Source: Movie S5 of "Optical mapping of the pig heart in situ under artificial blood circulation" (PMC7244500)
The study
The authors adapt high-speed optical mapping with voltage-sensitive fluorescent dyes to open-chest, anaesthetised pigs, imaging the electrical activity of the heart without removing it from the body.

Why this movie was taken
It is one of a series at different pacing periods (500 to 200 ms); here the heart is stimulated every 250 ms. The pig is on cardiopulmonary bypass, and the heart is stained with the near-infrared voltage dye di-4-ANBDQBS and given blebbistatin to suppress contraction. The camera views the anterior surface (right ventricle, anterior interventricular sulcus, left ventricle), about 55 x 55 mm. Left, green: signal with 532 nm excitation, 640 nm emission. Middle, red: 660 nm excitation, 720 nm emission. Right, blue: ratio of the two. Colours are display colours for the voltage-related signal. Green light penetrates the heart wall less deeply than red. Frames are 2 ms apart; the printed clock runs from 2 to 1000 ms. Scale bar 10 mm. The pacing site is not stated for this movie.

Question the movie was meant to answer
How does electrical excitation spread over the heart surface at this pacing period, and how do the three readouts compare?

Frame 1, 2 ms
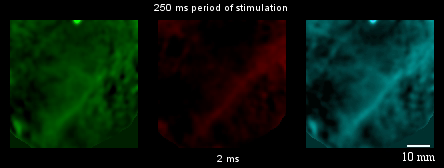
The ventricular wall here is an electrically coupled sheet of cardiomyocytes. When a cell fires, sodium channels open and its membrane depolarises within milliseconds. Current passing through gap junctions then brings its neighbours to threshold, so a wave spreads, faster along the fibres than across them. Calcium current sustains the plateau and potassium currents end it, and the cell is refractory until it has largely repolarised. Di-4-ANBDQBS in the membranes reports these voltage changes, while blebbistatin blocks myosin, leaving excitation with little contraction. Pacing every 250 ms (240 beats per minute) is fast for a pig, so each action potential must shorten enough to leave time for recovery. The test is whether every stimulus still captures and spreads evenly.

Most of both ventricles appears to be near rest, since the signal is low and patchy with no wavefront. The oblique band between them is probably the anterior interventricular sulcus, with its coronary vessels and fat. Its higher signal, clearest in the 660 nm and ratio readouts, could reflect late repolarisation, or residual motion or scaling over poorly responding tissue. A small focus at the edge of the field, strong with 532 nm excitation and in the ratio but not obvious at 660 nm, may be local activation or an artefact; later frames should tell.

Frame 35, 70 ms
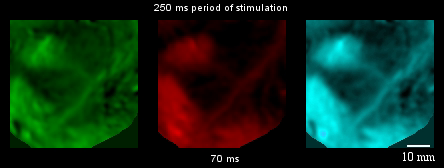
The paced beat has captured, and excitation is now crossing the ventricles, probably first on the right ventricular side of the sulcus. There, depolarisation starts at about 8–10 ms in a small patch at the field edge and grows continuously, so the pacing site probably lies nearby; the bright focus vanished by about 8 ms without spreading. The front advances at roughly 0.4 m/s lengthwise and 0.2–0.35 m/s toward the sulcus, an anisotropy expected of fibre-aligned coupling.

A second region on the same side fires late, at about 60 ms, across still-resting tissue. It follows the edge wave's origin by about 42 ms, against 23 ms in the companion recording at a 500 ms period, so incomplete sodium-channel recovery probably slows conduction at this rate. Myocardium beyond the sulcus depolarises along its margin within about 12 ms, too fast for surface spread within the view. Both could be breakthroughs of a wave inside the wall, perhaps Purkinje-assisted, since pig Purkinje cells lie mostly in the mid-myocardium (PMC6370232); the left ventricular front could instead have entered from beyond the view.

A 532 nm streak in the second region brightens some 20 ms before it fires, with little at 660 nm, so it is probably displaced tissue. The steady sulcus band is not repolarisation. All three readouts agree on the active regions; 660 nm and the ratio separate them better.

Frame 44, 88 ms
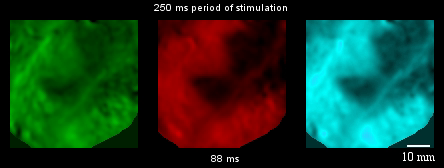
The separate waves are joining into one broad depolarised territory. On the right ventricular side, the edge wave and the late second region fuse at about 76–82 ms. A faint third patch, which appeared at the ventricular margin around 74 ms, is absorbed too; it could be another breakthrough or a wave entering from outside the view. Where fronts meet, neither can continue, because the tissue behind each is refractory.

The second region advances toward the far end of the sulcus at roughly 0.5 m/s. Its side facing the resting pocket moves at about 0.3 m/s, much like the edge wave on the opposite side, so the pocket is closing from both sides. Cross-fibre propagation or incomplete recovery could explain this slower closure. Across the sulcus, left ventricular excitation spreads at about 0.7 m/s, perhaps helped by activation from deeper layers.

Early-activated myocardium remains depolarised, so its plateau outlasts the spread seen so far. The 660 nm and ratio readouts outline the pocket sharply; at 532 nm it is shallower but in the same place.

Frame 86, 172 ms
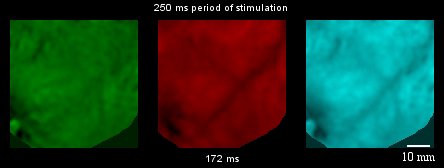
The ventricles completed activation and then moved through a shared plateau into early repolarisation. The resting pocket shrank from its edges and was gone by 116 ms, while the last tissue to fire, around the far end of the sulcus at the field margin, filled in between about 102 and 130 ms. There the 660 nm upstroke leads the shallower 532 nm one by about 6 ms, as expected if depolarisation rises from deeper layers. From onset near 10 ms, spread across the view thus took nearly half the 250 ms cycle.

After that, the signal fell gradually almost everywhere as calcium current presumably waned and potassium currents prevailed. Recovery begins where excitation began: the right ventricular margin dims first and is clearly dark at 660 nm by 158–172 ms, after an action potential of roughly 130 ms at half height. Paired bright and dark spots there at 532 nm suggest motion also contributes. Late-activated myocardium remains relatively bright, fitting later recovery.

The sulcus now looks darker than its depolarised neighbours at 660 nm and in the ratio. It does respond, with roughly 60–65% of the adjoining right ventricular signal, so vessel and fat probably dilute rather than abolish the myocardial signal there.

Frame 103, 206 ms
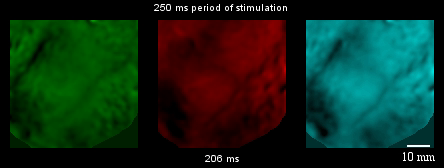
Repolarisation is now clearly regional. Recovery at the right ventricular margin has extended several millimetres inward and along the margin in all three readouts, which strengthens the case that the early dark patch was mainly recovery rather than motion. Separate areas darken at the left ventricular margin from about 194 ms and in the outer right ventricle by 200–206 ms. Recovery starts in several separate places because excitation arrived there as several separate waves: action potentials last about 115–130 ms at half height almost everywhere, so potassium currents end them in roughly the order in which they began, while gap junctions smooth differences between neighbours.

The central right ventricle and the myocardium toward the far end of the sulcus lag mainly because they fired late. The outer right ventricle fired about 20 ms before the centre and also has a slightly shorter action potential. The late regions need not run short of recovery time, since the next wave should also reach them late.

Fine mottling over the left ventricle and a sharp right ventricular streak, strong at 532 nm, probably reflect residual motion, which the ratio does not fully remove. The sulcus loses contrast at 660 nm without returning to the bright band seen at the start, so its baseline has probably shifted with motion.

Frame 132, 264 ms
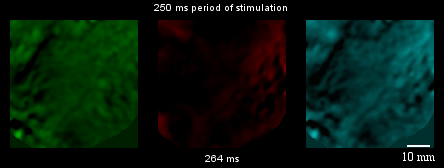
Repolarisation is nearly complete, and most of the right ventricle is back near rest. The central right ventricular island, among the last tissue to fire, shrank inward from its edges and faded into its surroundings by about 254 ms, while recovery also spread inward from the margin opposite. This probably reflects potassium currents finishing repolarisation in the order of activation, with gap-junctional current from recovered neighbours helping at the island's edges. Myocardium around the far end of the sulcus and the adjoining left ventricle stays brightest, fitting late recovery, although mottling suggests residual motion. The 660 nm signal falls most clearly; 532 nm and the ratio keep more background.

This resting state differs from the one before the first beat: the bright sulcus band is missing and the outer right ventricular streak is dark at 532 nm. Such fixed structures have probably been displaced, so the tissue may not have relaxed to its earlier position.

The edge focus reappeared at 532 nm and in the ratio from about 246 to 256 ms, and was gone by 258 ms. One-period recurrence and absence at 660 nm suggest a stimulus-linked light or artefact. A few milliseconds later, from about 260 ms, a faint 660 nm patch begins to rise at the right ventricular edge, probably the next wave starting.

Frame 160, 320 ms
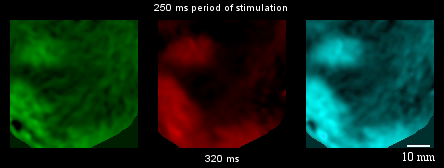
The next stimulus has captured, and the ventricles are repeating the previous beat's activation sequence one period later, mostly to within about 2 ms, supporting one-to-one conduction. The right ventricular edge wave grows continuously between 274 and 320 ms, its front again moving at about 0.2 m/s toward the sulcus and somewhat faster lengthwise.

The separate right ventricular region emerges faintly near 310 ms and spans over 10 mm by 320 ms, with resting tissue still between it and the edge wave. Myocardium beyond the sulcus starts depolarising along its margin over the same interval. Their recurrence favours a fixed route, perhaps inside the wall and Purkinje-assisted, over chance re-excitation. The second region is clearer at 660 nm and in the ratio than at 532 nm, but neither wavelength leads by more than about a frame, so its depth of origin stays open.

Activation repeats, but its background does not. The sulcus band that was bright during the first beat's onset is missing at 532 nm, and dark spots replace the earlier crescent at the edge wave's start. Residual contraction or baseline therefore differs between these two beats. Myocardium toward the far end of the sulcus is still losing its residual 660 nm signal, so late recovery overlaps the new beat.

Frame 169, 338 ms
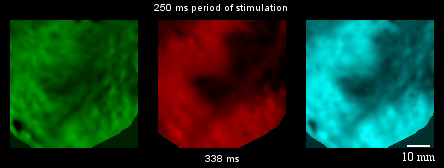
The second paced beat has reached its merging stage on the same schedule as the first. The right ventricular edge wave and the separate region join by about 332 ms, and the faint third patch at the ventricular margin reappears near 328–330 ms and is absorbed by 338 ms. Each event falls about one 250 ms period after its counterpart, so cells along these routes regained enough sodium-channel availability to conduct again with at most about 2 ms of extra delay.

Past the junction, the fused front spreads at roughly 0.5 m/s toward resting myocardium at the far end of the sulcus. The left ventricle depolarises at about 0.7 m/s, with a ragged front, again suggesting help from deeper layers or Purkinje fibres. A resting pocket persists beside the sulcus, closing from both sides at about 0.3 m/s, distinct at 660 nm and in the ratio but blurred at 532 nm.

The outer right ventricular streak brightens at 532 nm less than in the first beat, and the sulcus is already a dark line there. Excitation repeats more faithfully than these motion-sensitive features do.

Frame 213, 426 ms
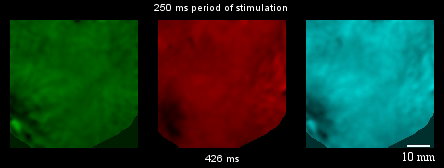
The second beat has completed activation, passed through a shared plateau and begun to repolarise, again about 250 ms behind the first. The resting right ventricular pocket shrinks to a remnant a few millimetres across by 352 ms and is gone by 368 ms. Myocardium at the far end of the sulcus fills last, with its outermost strip depolarising between about 352 and 382 ms. The converging waves extinguish one another, with no sign of re-entry.

The signal then falls gradually across both ventricles, probably as calcium current wanes and potassium currents take over. The right ventricular margin again recovers first, as it fired first: it dims by about 396 ms and darkens over several millimetres by 426 ms in all three readouts, though bright and dark spots at 532 nm suggest motion contributes.

This plateau is not an exact copy of the first. At 532 nm the sulcus is a distinct dark line around 370 ms, when in the first beat it had almost merged with its surroundings. Left ventricular mottling peaks near 360 ms and has nearly vanished by 426 ms, although that myocardium is still largely depolarised. Residual contraction differing between the beats would explain both better than uneven dye response.

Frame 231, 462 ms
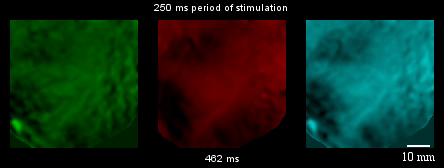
Potassium currents are now carrying several regions of the ventricles toward rest, repeating the first beat's regional recovery about one period later. The right ventricular margin recovers over a larger area, mainly along the margin. A separate outer right ventricular area dims from about 438 ms and spans roughly 20 mm by 462 ms, while the left ventricular margin darkens from about 450 ms. The outer right ventricular patch mostly deepens in place, and its border with the still-depolarised central right ventricle hardly moves after 450 ms. Most of the difference across that border is inherited from activation, since the centre fired about 20 ms later; an action potential roughly 10 ms longer adds the rest.

Recovery is not identical to the first beat. At 660 nm the left ventricle half-recovers about 4–7 ms later than a strict 250 ms repeat and the central right ventricle about 4 ms later, while the edge and outer right ventricle keep time. The sulcus emerges as a bright band at 660 nm and in the ratio, whereas it was still dark at this stage of the first beat, and left ventricular mottling returns at 532 nm. Slight action-potential prolongation is possible, but changed residual contraction could shift the signal the same way. The bright marginal spot at 532 nm and in the ratio, absent at 660 nm, is probably not depolarisation.

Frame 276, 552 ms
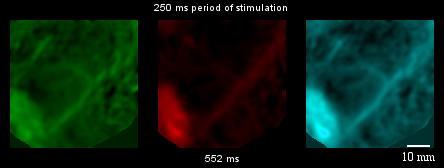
The ventricles have finished the second repolarisation and accepted a third stimulus, so conduction remains one-to-one. The central right ventricular island shrinks toward the sulcus and is nearly gone by 506 ms, probably as potassium currents finish repolarisation. Myocardium at the sulcus's far end again recovers late, still fading at 522 ms.

The sulcus and a thin arc joining it, probably a coronary branch, stand out bright against resting neighbours. They looked like this before the first beat but not before the second, so the resting picture repeats every two beats: a 500 ms alternation. It is strongest along vessels, the streak and the left ventricular mottling, as expected of residual contraction that alternates; alternating calcium release, which would also vary action-potential duration slightly, could drive it.

The new edge wave is clear at 522 ms, and by 552 ms its depolarised territory reaches about 13 mm inward and over 25 mm lengthwise. Its front moves at 0.2–0.3 m/s, as before, so sodium-channel recovery seems comparable from beat to beat. The crescent around a dark centre at 522 ms appears at 532 nm and in the ratio, but the 660 nm patch is filled, so the centre is probably a shallow optical or motion effect. The distant edge focus flashes at about 494–508 ms without spreading, again locked to pacing. The outer right ventricular streak brightens at 532 nm but not at 660 nm, so it probably reflects motion; separate activation is not yet clear there or beyond the sulcus.

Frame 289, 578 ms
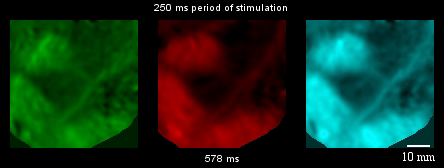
The third paced beat is repeating the earlier route, with the ventricles now depolarising from three separate fronts. The right ventricular edge wave moves toward the sulcus at about 0.2 m/s, as expected for slow cell-to-cell conduction. The separate right ventricular region grows from a faint 660 nm patch at 560 ms to roughly 25 by 15 mm at 578 ms. Its side facing the sulcus advances at 0.3–0.5 m/s, and only a few millimetres of resting tissue separate it from the edge wave.

Beyond the sulcus, left ventricular myocardium depolarises along some 30 mm of margin between about 564 and 574 ms, too fast for surface spread within the view. A third recurrence favours a fixed route, either inside the wall, perhaps Purkinje-assisted, or, for the left ventricle, from tissue outside the view. Timing trails the previous beat by about 250 ms, so sodium-channel recovery is probably similar.

The bright sulcus, its arc and the dark left ventricular spots look as they did during the first beat rather than the second, so excitation repeats every beat while these fixed structures repeat every other beat. The bright 532 nm streak, present before this region fires and nearly absent at 660 nm, belongs with them and probably reflects motion rather than early activation.

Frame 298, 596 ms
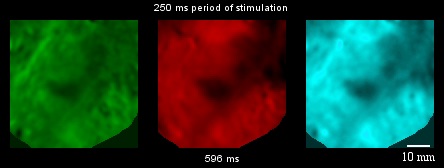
The third paced beat has reached its merging stage, about 250 ms after the second, so sodium channels again recovered enough to conduct along the same routes within about 2 ms of the earlier timing. The right ventricular edge wave and separate region join at about 578–584 ms, and the faint patch at the ventricular margin grows and is absorbed by about 590 ms. The fused front then advances at roughly 0.5 m/s toward resting myocardium at the sulcus's far end, while the left ventricle depolarises at about 0.7 m/s, with a ragged front.

The resting pocket shrinks to about 13 by 8 mm, sharp at 660 nm and in the ratio but shallow at 532 nm. It closes from both sides, at about 0.3 m/s each, as in the earlier beats. The sulcus loses contrast as its neighbours depolarise, because vessel and fat dilute its response. The 532 nm streak outlasts the activation front and is nearly as bright as in the first beat, brighter than in the second, again favouring motion that alternates between beats.

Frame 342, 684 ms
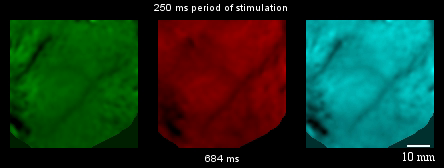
The third beat has finished activating the ventricles, and potassium currents are now starting to end its shared plateau. The resting pocket is only a faint trace at 610 ms and gone by 626 ms, while the margin around the far end of the sulcus depolarises last, by about 640 ms. Spread again takes roughly 120–130 ms, with no re-entry.

The signal then falls gradually across both ventricles. The right ventricular margin leads a third time, dimming at 660 nm by 654 ms and darkening over about a centimetre by 684 ms, as expected of the tissue that fired first. A small dark spot there at 532 nm and in the ratio predates this, so motion probably adds to it.

The sulcus and its joining arc stand out dark at 660 nm, about as in the first beat and roughly twice as deeply as in the second. A smaller response alone would give the same contrast every beat, so alternating residual contraction probably contributes. The outer right ventricular streak fits this: it inverts from bright to dark between 596 and 684 ms, as it did in the first beat, while 660 nm shows little matching line, favouring tissue displacement.

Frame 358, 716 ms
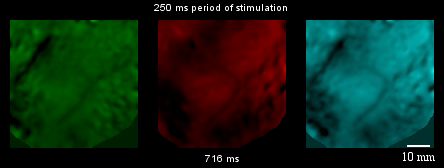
Potassium currents are returning the ventricles to rest region by region for a third time, on nearly the timetable seen before. At the right ventricular margin, recovered tissue spreads mainly along the edge. The outer right ventricle dims from about 694–700 ms and deepens across roughly 20 mm by 716 ms, while the left ventricular margin darkens from about 700 ms.

The central right ventricle and the myocardium around the far end of the sulcus stay depolarised. The central island's outer border lies close to the thin arc and hardly moves while tissue beyond it recovers. Later activation accounts for most of the island's lag, with a slightly longer action potential adding to it, although a weakly responsive vessel may sharpen that border.

Two-beat alternation is clear at this stage. The sulcus is dark, as in the first recovery but unlike the second, when it was a bright band. At 660 nm the left ventricle half-recovers about 4–7 ms earlier than in the second beat and the island about 4 ms earlier, returning close to first-beat timing. Left ventricular mottling is also strong at 660 nm, and a dark 660 nm spot coincides with the inner end of the outer right ventricular streak. This readout is therefore not free of probable motion, and a small electrical alternans cannot be told apart from alternating contraction.

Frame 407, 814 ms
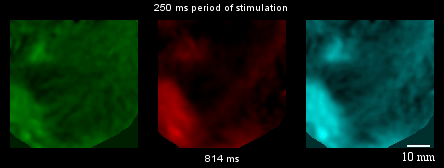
The ventricles have completed a third recovery and captured a fourth stimulus, still one-to-one. As potassium currents finish repolarisation, the central right ventricular island contracts toward the sulcus and is nearly gone by 748 ms. Myocardium near the sulcus's far end still fades at 798 ms, overlapping the new beat.

The edge wave is distinct by 782 ms and advances toward the sulcus from about 9 to 15 mm inward by 814 ms, at 0.2 m/s. It runs lengthwise at about 0.4 m/s. By 814 ms the separate right ventricular region depolarises in all three readouts, with resting tissue between, and myocardium beyond the sulcus brightens along its margin. This again favours a fixed route.

The resting ventricles now resemble the state before the second beat: the sulcus is no longer a bright band, and the outer streak is dark at 532 nm until about 748 ms, fading by 798 ms. Bright-sulcus rest has thus alternated with dim-sulcus rest through four stimuli. Residual contraction that relaxes more completely after alternate beats would explain this, although the movie does not measure contraction.

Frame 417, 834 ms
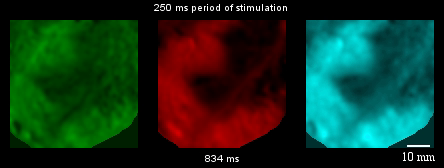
The fourth paced beat is reaching its merging stage on the established 250 ms schedule, so enough sodium channels have recovered for conduction along the same routes. The separate right ventricular region grows from a dim patch about a centimetre across to more than 20 mm and joins the edge wave by about 834 ms. Another patch enters at the ventricular margin around 824–828 ms and is joining it.

The second region brightens over roughly 10 ms as it expands. Its side facing the sulcus advances at an apparent 0.4–0.5 m/s, against about 0.2 m/s for the edge wave. A depth-averaged signal from a wave rising obliquely through the wall would probably look like this, although fibre direction could contribute. Left ventricular myocardium depolarises inward at about 0.7 m/s with a ragged front, fitting help from deeper layers.

Resting tissue between the fronts remains open toward the sulcus, sharp at 660 nm and in the ratio but shallow at 532 nm. The sulcus band and the 532 nm streak are fainter than in the third beat and resemble the second, so the two-beat alternation continues in these motion-sensitive structures while activation timing stays within about 2 ms.

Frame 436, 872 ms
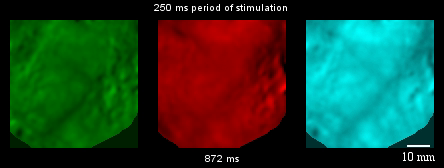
The fourth paced beat has excited nearly all the visible ventricles and is settling into a shared plateau, sustained by calcium current. The right ventricular pocket is cut off from other resting tissue by about 846 ms, then shrinks almost in place from roughly 13 mm to 9 mm wide by 854 ms. Only a trace remains at 860 ms, and none at 866 ms. Excitation thus closes in from all sides, again with no re-entry, on the established 250 ms schedule.

The fused front crosses toward the far end of the sulcus at 0.5 m/s or more and becomes diffuse. The 660 nm upstroke leads the shallower 532 nm one there by about 6 ms, so this late tissue is probably activated partly from below. A narrow strip at that margin is still filling at 872 ms, about 115 ms after onset.

Left ventricular mottling and the outer right ventricular streak strengthen once local tissue has depolarised, suggesting residual contraction following excitation. A small dark spot at the right ventricular margin appears by 846 ms, too early for recovery, so it probably also reflects motion.

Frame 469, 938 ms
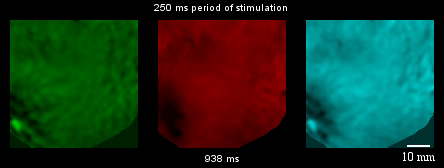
The fourth beat has completed activation, and potassium currents are beginning to end its shared plateau as calcium current presumably wanes. The last strip at the far end of the sulcus is mostly depolarised by 882 ms, with only a trace left at 894 ms. The signal then declines gradually across both ventricles.

The right ventricular margin recovers first for a fourth time. It dims at 660 nm from about 906 ms and deepens largely in place to some 9 by 20 mm by 938 ms, when the outer right ventricle is also starting to dim. Half-recovery in both regions stays within about 3 ms of the 250 ms schedule at 660 nm, so alternation elsewhere does not extend clearly to these places. The adjacent bright spot at 532 nm and in the ratio appears by 894 ms, so it probably reflects tissue displacement that the ratio fails to cancel.

Coarse left ventricular mottling fades from 906 to 938 ms while that tissue remains depolarised, as it did in the second beat, which points to changing residual contraction rather than to voltage. The dark sulcus line likewise fades at 660 nm, whereas it persisted through this stage of the first and third beats.

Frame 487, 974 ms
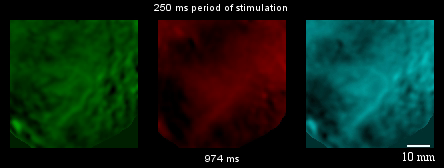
Potassium currents are carrying the fourth beat's action potentials back to rest region by region, close to the same 250 ms timetable. The outer right ventricle, only faintly dim at 938 ms, deepens and spreads toward the outer field margin to span roughly 25 mm by 974 ms. The right ventricular margin's recovered zone extends along the edge, and the left ventricular margin darkens from about 950 ms.

The central right ventricle and the far end of the sulcus stay depolarised. The central island's border with the outer right ventricle hardly moves while the contrast across it grows, because the island fired about 20 ms later and has an action potential some 10 ms longer.

The sulcus and its joining arc emerge bright, as in the second beat, though they were dark at this stage of the first and third. Loss of signal from neighbouring myocardium cannot explain that difference, because it happens every beat; alternating displacement or baseline probably does. At 660 nm the left ventricle and island again half-recover about 4–7 ms later than in the odd beats, consistent with slight electrical alternans but not free of motion. Paired lines at the outer streak change within about 30 ms, and left ventricular mottling returns at 532 nm beside the sulcus, both probably as residual tension relaxes.

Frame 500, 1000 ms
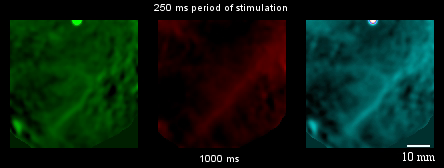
The ventricles are finishing the fourth repolarisation as potassium currents bring the late-recovering cells back to rest. At 660 nm the central right ventricular island dims across its whole width while its outer edge draws in toward the sulcus, and little remains beyond the sulcus band by 1000 ms. The island faded at about 254, 506 and 748 ms before, so recovery keeps close to the 250 ms timetable, lagging by only a few milliseconds after the second and fourth beats. Myocardium around the far end of the sulcus stays brightest, fitting late activation and late recovery.

The bright sulcus and its arc complete the two-beat pattern: the ventricles now look as they did at about 2 and 502 ms, and unlike 252 and 752 ms. Alternating residual contraction is the simplest reading, since the pattern follows vessels and mottling; small alternation of the action potential may accompany it.

The edge focus returns by 996 ms and saturates the ratio by 1000 ms, but is absent at 660 nm. Its round shape and timing make it probably a stimulus-linked artefact, perhaps an indicator light or electrode, rather than membrane depolarisation. No fifth wavefront is clear when the recording ends, so its capture cannot be judged. Fixed 532 nm mottling beside the sulcus persists in the ratio, which therefore does not fully cancel motion or uneven staining.

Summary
Sodium current fires each ventricular cell, and gap-junctional current excites its neighbours. Calcium current then probably sustains the plateau until potassium currents restore rest. Four paced beats are visible, each activating about 250 ms after the last, mostly within about 2 ms. An edge wave on the side I take as right ventricular (clear at 70, 320, 552 and 814 ms) starts at about 10 ms in each cycle and moves at about 0.2–0.35 m/s toward the sulcus and 0.4 m/s lengthwise. A separate right ventricular region and the myocardium beyond the sulcus then depolarise, and the fronts merge (about 76–82, 332, 578–584 and 834 ms). The last pocket and the far end of the sulcus fill by about 130 ms after the cycle starts. Action potentials last about 115–130 ms at half height, so recovery largely repeats the activation order: first the right ventricular margin (half-recovered near 144, 388, 644 and 890 ms), last the central right ventricle and the sulcus's far end. I saw no re-entry. Beats alternate, however: beats 1 and 3 match, and differ from 2 and 4, chiefly along the sulcus, streak and mottling. The recording ends before a fifth capture can be judged.

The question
The movie answers this partly. Excitation spreads one-to-one as an edge wave joined by separate later-activated regions, shown at 70–88, 320–338, 552–596 and 814–872 ms. The pacing site probably lies near the edge wave, but surface imaging cannot establish the route inside the wall. The fast rate matters: the central right ventricle fires about 80 ms after the edge wave's origin here, against 50 ms and 30 ms in the companion recordings at 300 and 500 ms periods, fitting incomplete sodium-channel recovery. All three readouts agree on the main sequence. The 660 nm signal separates active from resting tissue best, the ratio is similar with more background, and 532 nm is shallower in contrast and more disturbed by mottling. The 660 nm upstroke leads 532 nm by about 6 ms at the sulcus's far end and 2 ms in the central right ventricle, as expected if late tissue is reached from deeper layers; elsewhere they agree within a frame. The ratio does not fully cancel probable motion (264 ms) or the 532 nm edge focus (1000 ms). The authors' review warns that such a ratio can hide alternans confined to certain layers (PMC7698624).

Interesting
First, the resting picture alternates with a 500 ms period: the sulcus is bright at 2, 502 and 1000 ms and not at 252 or 752 ms. At 660 nm, half-recovery in the left ventricle and central right ventricle is also about 4–7 ms later in beats 2 and 4. Consecutive beats in the 300 and 500 ms recordings differ much less overall. I am confident of the alternation, but only moderately that it is mainly residual contraction; a small electrical alternans, perhaps driven by calcium cycling, is possible. Microelectrode or monophasic action potentials with a tension or calcium recording, and stronger uncoupling, would separate these.

Second, the separate right ventricular region recurs in every beat across still-resting tissue (814 ms), suggesting an intramural or Purkinje-assisted breakthrough; pig Purkinje cells lie mostly in the mid-myocardium (PMC6370232). I am moderately confident that it is real but unsure of the route, since 660 nm does not lead there. The left ventricular front may have entered from outside the view. Needle electrodes through the wall, or moving the pacing site, would test this.

Third, late-recovering tissue overlaps the next wave without visible block (320 and 798 ms). Because recovery time closely tracks activation time, that tissue is probably protected by being reached late again. Confidence is moderate. A premature stimulus inside it, or pacing from another site, would test its safety margin.

